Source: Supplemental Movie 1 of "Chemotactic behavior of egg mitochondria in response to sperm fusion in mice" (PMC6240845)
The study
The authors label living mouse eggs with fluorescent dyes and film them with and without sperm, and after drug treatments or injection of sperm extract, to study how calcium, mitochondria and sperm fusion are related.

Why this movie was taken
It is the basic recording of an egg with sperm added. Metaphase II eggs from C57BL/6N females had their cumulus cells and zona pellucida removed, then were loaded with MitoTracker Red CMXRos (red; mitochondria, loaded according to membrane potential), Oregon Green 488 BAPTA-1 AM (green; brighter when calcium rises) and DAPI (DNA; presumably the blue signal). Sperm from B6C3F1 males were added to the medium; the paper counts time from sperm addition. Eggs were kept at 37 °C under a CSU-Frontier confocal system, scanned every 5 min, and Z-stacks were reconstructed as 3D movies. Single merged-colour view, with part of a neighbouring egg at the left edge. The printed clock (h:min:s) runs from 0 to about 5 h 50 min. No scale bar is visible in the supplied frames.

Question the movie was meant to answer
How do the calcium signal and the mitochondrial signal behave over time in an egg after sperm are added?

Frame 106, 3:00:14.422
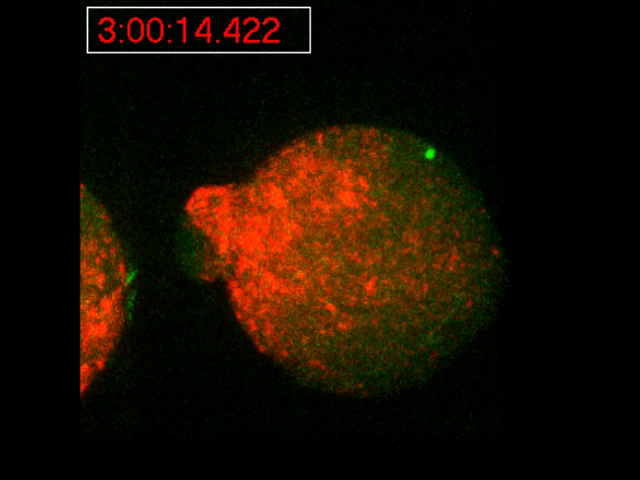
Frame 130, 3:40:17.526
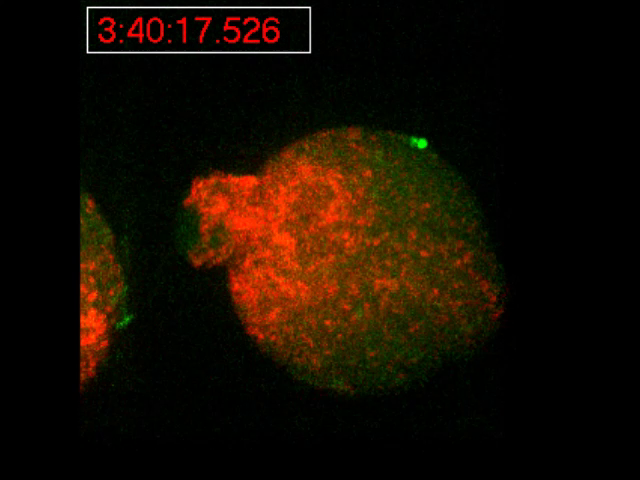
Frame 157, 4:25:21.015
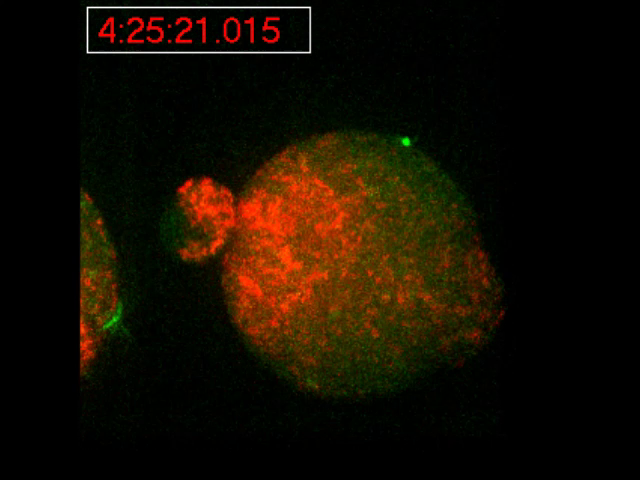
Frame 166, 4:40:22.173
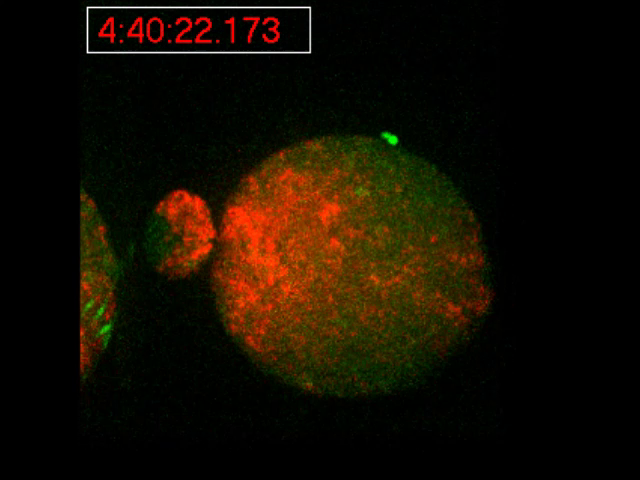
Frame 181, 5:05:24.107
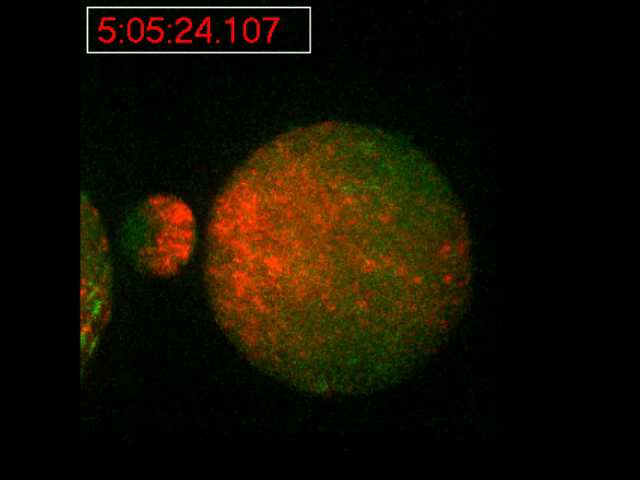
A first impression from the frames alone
The bulge is nearly antipodal to the polar body and lasts about as long as the furrow stays open. Seen: by eye the bulge lies within about 10 degrees of the point opposite the polar body at 3:40 and 4:25. It appears by 3:00 as lobe growth stalls, is prominent while the neck is broad, and collapses within one scan (4:35 to 4:40), about 15 min after the first cleft, after which the egg rounds up. The notes compare it only with the sperm rod, whose projected direction it also matches. Established: fertilization cones form over sperm chromatin and regress near pronucleus formation. Inference: the match could be a sperm that entered opposite the spindle, but a tense, stalled furrow could also push cytoplasm out of the weakest distal cortex, or one drop in contractility could end both events. A pressure-coupled bulge would look like a cone without marking sperm entry.

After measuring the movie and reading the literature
Bulge opposite polar body: probably an ordinary fertilization cone
One fertilized mouse egg grows a temporary bulge almost opposite the polar body it is expelling; sperm DNA cannot be seen in it, but in the one other fertilized egg filmed, where sperm DNA is visible, such a bulge sits on the sperm DNA and not opposite the polar body, so it is probably the long-known fertilization cone.

What could not be tested comes first. Sperm DNA is not visible in the main bulge, pressure and actomyosin were never measured, and no sperm-free, zona-free egg extrudes a polar body in these movies. The cause is inferred.

The bulge itself is real (1 of 1 main egg). It rises from a 3-6 px baseline to 10 px at 170 min and 32 px (24% of the radius) at 275 min, then falls to 19 px at 280 and 6 px at 295 min, within 0-10 deg of the projected antipode of the polar-body lobe from 170 to 285 min. A gap in the neck opens at 275 min and the fall begins in the next scan. Onset is a little earlier, and collapse a little slower, than first described.

Furrow pressure is not supported. The bulge triples while neck width stays about flat, though height and width correlate at the lowest threshold (0.50, p 0.02). In movie 4, the only egg with visible sperm DNA, the bulge sits on that DNA, 112-118 deg from the polar body (1 of 1). It reaches 15-18 px at 170 min, against 2-6 px at the antipode over 150-185 min. As it falls, the DNA moves inward. So an antipodal bulge appears in 1 of 2 fertilized eggs, and in 0 of 1 extract-activated egg, a weak control because its zona is intact. Against my reading, the movie 4 antipode shows small residuals, up to 8.3 px at 110 min and 7.6 px at 190 min, and its cone is only half as high as the main bulge.

In the main egg a bright rod appears just before the first calcium rise at -26, then -16 to -19 deg, near the later bulge (-5 to -24 deg). Rotation limits that match. The bulge fills with mitochondria, which the authors report moving to fused sperm.

This is established biology: sperm chromatin raises a polar-body-like cone that regresses by pronuclear formation, without one at the opposite cortex (Deng 2009); cones flatten as the male pronucleus moves in; sperm fuse away from the spindle. Near-antipodality in one projection is a modest coincidence (6-11%, inference).

The whole text and all six figures say nothing of the bulge. What remains is whether cone collapse is timed with neck closure: seen in the main egg, not in movie 4, where the neck looks narrow before the cone peaks (by eye). Labelled sperm DNA and actin in many zona-free eggs, with strontium-activated controls, would decide.

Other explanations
Furrow pressure pushing out weak distal cortex, no sperm needed: about 7%. For: near-antipodal; ends around neck closure; positive height-neck correlation at the lowest threshold (0.50, p 0.02); small antipodal residuals of up to 8.3 px in movie 4 at 95-135 min while its polar body was forming. Against: the bulge triples from 10 to 30 px, 170-265 min, while neck width stays about flat; movie 4's large bulge is over sperm DNA, not at the antipode, and peaks at 170 min when its polar-body neck already looks narrow (by eye); movie 6 far side at most about 5.5 px (R 65-67; 2-4 px mostly) while its lobe reaches 17 (zona-intact so weak); Deng 2009 reports chromatin-induced cones and none at the opposite cortex.
One fall in contractility ends both cone and furrow, as an add-on to the cone reading: about 15%. For: the 275-280 min coincidence (1 of 1 main egg); shared actomyosin mechanism. Against: in movie 4 the cone goes between 180 and 185 min, with the neck narrow from about 155-160 min by eye, so the coincidence was not seen in the second egg; a Ca rise at 185 min confounds that outline, but the bulge is still gone at 190. True abscission is not visible in either egg.
Rotation of an existing bump into profile as the whole account: about 5%. For: shift and rotation at 170-180 min. Against: 9.7 px already at 170 min and 100 min of growth.
Contact or display artefact: about 3%; no neighbour on that side.

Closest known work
Nearest: PMC2746308 (Deng lab 2009, opened). Zona-free mouse eggs: sperm chromatin raises an actomyosin cone like a polar body that never abscises and regresses by pronuclear formation; injected sperm chromatin or DNA beads do it in SrCl2-activated eggs, and the opposite cortex does not. Same: shape, timing alongside the second polar body, regression. Left as new here: only the projected angle and the cone height against neck gap in one egg.
PMC7864974 (2021, opened by passages): flattening cone moves the male pronucleus inward; pronuclear migration is not driven by global pressure gradients (indirect).
PMC8404465 (2021, opened by passages): sperm fuse away from the spindle; cone and actin caps never fuse (n = 31 there). Explains a far-side cone, not exact antipodality.
PMC7401816 (abstract only): polar relaxation in C. elegans, an analogy for the rival.

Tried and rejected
Rigid-rotation correction of the rod: bead and texture turn opposite ways. Correlation in a check used the wrong column; redone in a check. Sperm DNA in the main bulge: blue empty. Movie 4 antipode residuals near 8-10 px in a check: re-measured after removing attached specks; they shrank to 3-8 px at 95-135 min and 5-8 px at 190-200 min but did not vanish, so they are reported as counter-evidence and not dismissed as debris. Automatic neck width in movie 4: failed, the window ran past the lobe tip; only the straightened pictures were used. Movie 5 outline: frames 5-85 merge with neighbours; frames 125-245 free side 3.8-5.2 px.

